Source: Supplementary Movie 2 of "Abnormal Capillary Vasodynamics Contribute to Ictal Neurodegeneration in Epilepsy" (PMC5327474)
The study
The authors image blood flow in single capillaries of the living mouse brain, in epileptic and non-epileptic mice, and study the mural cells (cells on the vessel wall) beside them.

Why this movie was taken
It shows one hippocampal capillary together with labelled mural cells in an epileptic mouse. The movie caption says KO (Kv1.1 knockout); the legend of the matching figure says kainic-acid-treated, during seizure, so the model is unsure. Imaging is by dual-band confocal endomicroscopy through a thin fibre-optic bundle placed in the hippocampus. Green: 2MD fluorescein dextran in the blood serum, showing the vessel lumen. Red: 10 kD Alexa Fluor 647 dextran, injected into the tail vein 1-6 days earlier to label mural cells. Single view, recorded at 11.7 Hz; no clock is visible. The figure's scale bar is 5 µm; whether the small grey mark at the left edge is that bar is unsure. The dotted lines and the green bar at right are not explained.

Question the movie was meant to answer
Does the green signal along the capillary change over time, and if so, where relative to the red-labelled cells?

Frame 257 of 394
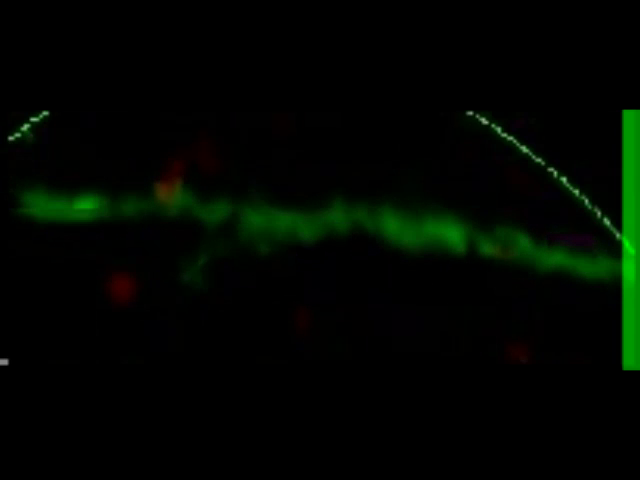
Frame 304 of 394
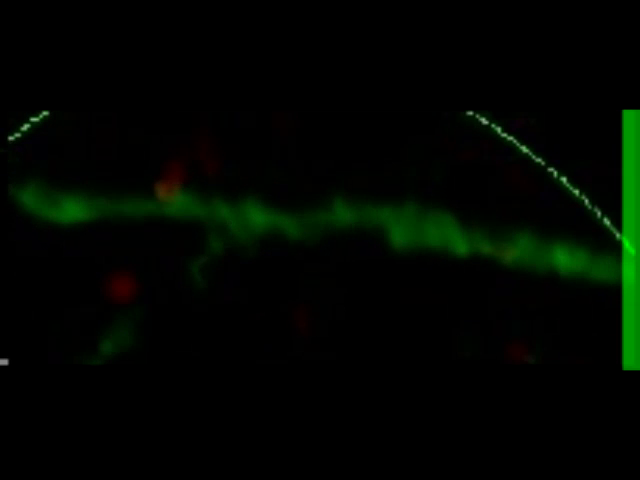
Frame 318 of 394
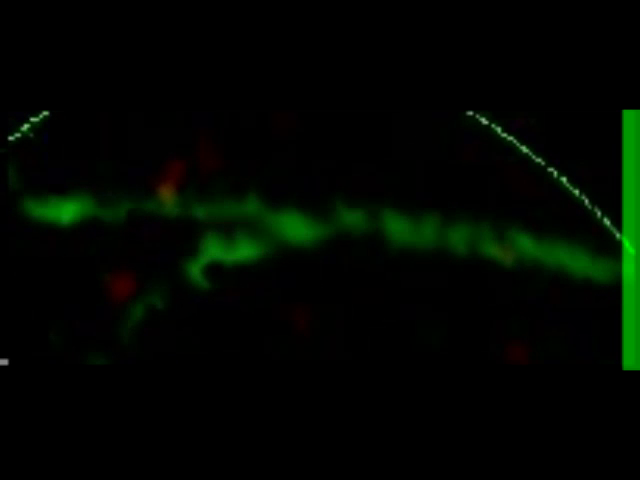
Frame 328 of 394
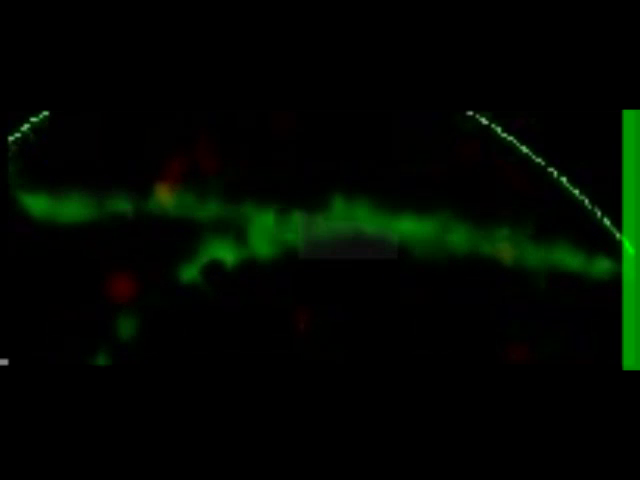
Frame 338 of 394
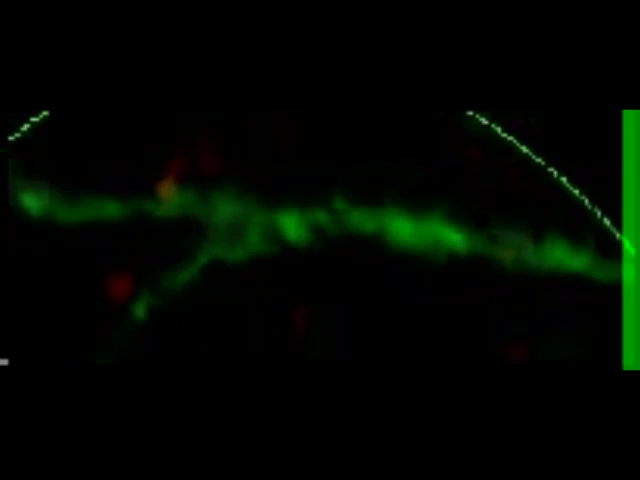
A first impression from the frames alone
An unfed capillary branch reopens as a plasma front that passes a labelled mural cell toward the junction. Seen: in frame 287 the branch is nearly dark. Plasma lies on the far side of the arrowed cell in frame 304, reaches its edge in frame 309, and by frame 318 beads lie past the cell while the inner arm is broad and bright. Inference: flow resumed from upstream, so the branch feeds the junction. The block could have been mural constriction, a stalled blood cell or lost upstream pressure. The labelled cell does not visibly move or change shape, so its relaxation is not shown. The place fits mural control of a single capillary limb during epileptic activity, and the suddenness deserves explanation.

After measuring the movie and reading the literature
Plasma refills a dark capillary branch past a cell
In one hippocampal capillary branch of an epileptic mouse, plasma returned once from the edge of the view and passed a labelled wall cell within about half a second, but the movie does not show whether that cell, or something outside the view, let the flow back in.

The cause of this reopening cannot be tested here: the wall is unlabelled, blood cells are unlabelled, and the vessel leaves the crop just past the cell. What is seen is one event in one branch.

The outer branch stayed dark for frames 96-297, about 7 s. Plasma then entered from the field edge and advanced in order, reaching the arrowed cell's level by about frame 305 and 112 px by 311. Boxes that ignore my drawn path give the same order. The front covers only about five acquired images. The file has a hard cut at 95/96 and repeats 326-349 as 350-373, but the event lies in an uncut stretch.

The first reader's account needs two corrections. First, the inner arm was not simply filled by this front. It began to light at 309-310 while the gap before it held almost no signal, and it had been bright earlier with the outer branch dark in 72 of 202 frames. Its sharp rise nevertheless coincides with the front and has no match in those 202 frames, so the two share a cause or the front passes out of focus. A second entry is possible, not shown. Second, the labelled cell is not unchanged. Its centre holds, but its area falls from 910 to 763 px between frames 265 and 305, beginning before plasma appears. That favours a role for the cell. It is weakened by an equally small label in frames 1-95, when the branch was dark, by plasma overlap with the vessel-facing side, and by variation in another red spot.

On balance I favour a release or flow shift outside the field, at about even odds. The stretch beyond the cell was dark and filled first, and the front did not stop at the cell, although it slowed near it. Shape change of the arrowed cell, a moving red-cell plug and focus change all remain possible. The inner arm's partly ordered dimming beforehand fits a plug but is not clean.

Of two other movies opened, one (Movie 1) shows a similar edge-to-inside refill and one (Movie 3) resolves none; neither shows a front passing a labelled cell.

The source paper already pictures the dark and filled states in Figure 4A-H and calls the event mural-cell vasospasm. Its supplement describes rapid release and red-cell blockage. Brief cortical stalls with restart are known (PMC10495839). What is left is the filling order in one branch and a caution about the release site.

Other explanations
1. The arrowed mural cell changed shape and released the block (the authors' framing; ~22%). For: lumen abuts the cell; label shrinks across the release and starts before the front; front slows there. Against: far side equally dark and filled first; label was just as small (769 px) in frames 1-95 with the branch dark; the vessel-facing loss at 305 coincides with green rising in the box (0.1 to 2.5), so colour compression or overlay may cause it; another red spot also varies (382 to 134 px). Label area is not wall tension.
2. Packed red cells or a leukocyte plug moved on, plasma behind (~18%). For: inner arm dims before the front, partly in order toward the junction (rho 0.58, outliers); the paper reports red-cell clogging (Supplementary Figure 8D). Against: cells unlabelled; loss of inflow would dim it too.
3. Axial focus shift (~7%). For: label size changes and a persistent dim gap; one confocal plane. Against: ordered filling, steady label centre and main vessel.
4. Editing or compression artefact of the front (~3%). File is cut and looped, but not inside 297-325.

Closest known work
PMC5327474 (source, opened in passages): the same event is pictured; same reopening beside a labelled cell; it reads it as mural vasospasm and does not, in what I read, describe the front.
PMC10495839 (opened in passages), the nearest other paper: brief capillary stalls in mouse cortex, most under 8 s, flow then resumes. Same stop-and-restart; differs in cortex, no seizures, red-cell shadows, no front past a mural cell.
PMC9204343 (opened in passages): neural activity helps clear microsphere-plugged capillaries; differs in method and has no front.
PMC8962364 and PMC12340613: search listing only, not opened.
Left as new: direction and order of filling in one branch, and a caution on assigning its release to the arrowed cell.

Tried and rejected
Main-capillary flow direction by lagged correlation: aliased, peaks near zero lag. Bead direction over short steps: s 20 to 50 peaks at -4 frames, 50 to 74 at +4, contradictory, not used. Correlation across the dim gap: periodic and contaminated by the 24-frame repeat. Ordered dark front before the plasma: only partial. Inner arm lighting as chance: rejected, no comparable rise in 96-297. My earlier statement that the label did not change: withdrawn. Movie 1 first path missed the vessel and was redrawn. Movie 3 front: not resolved.

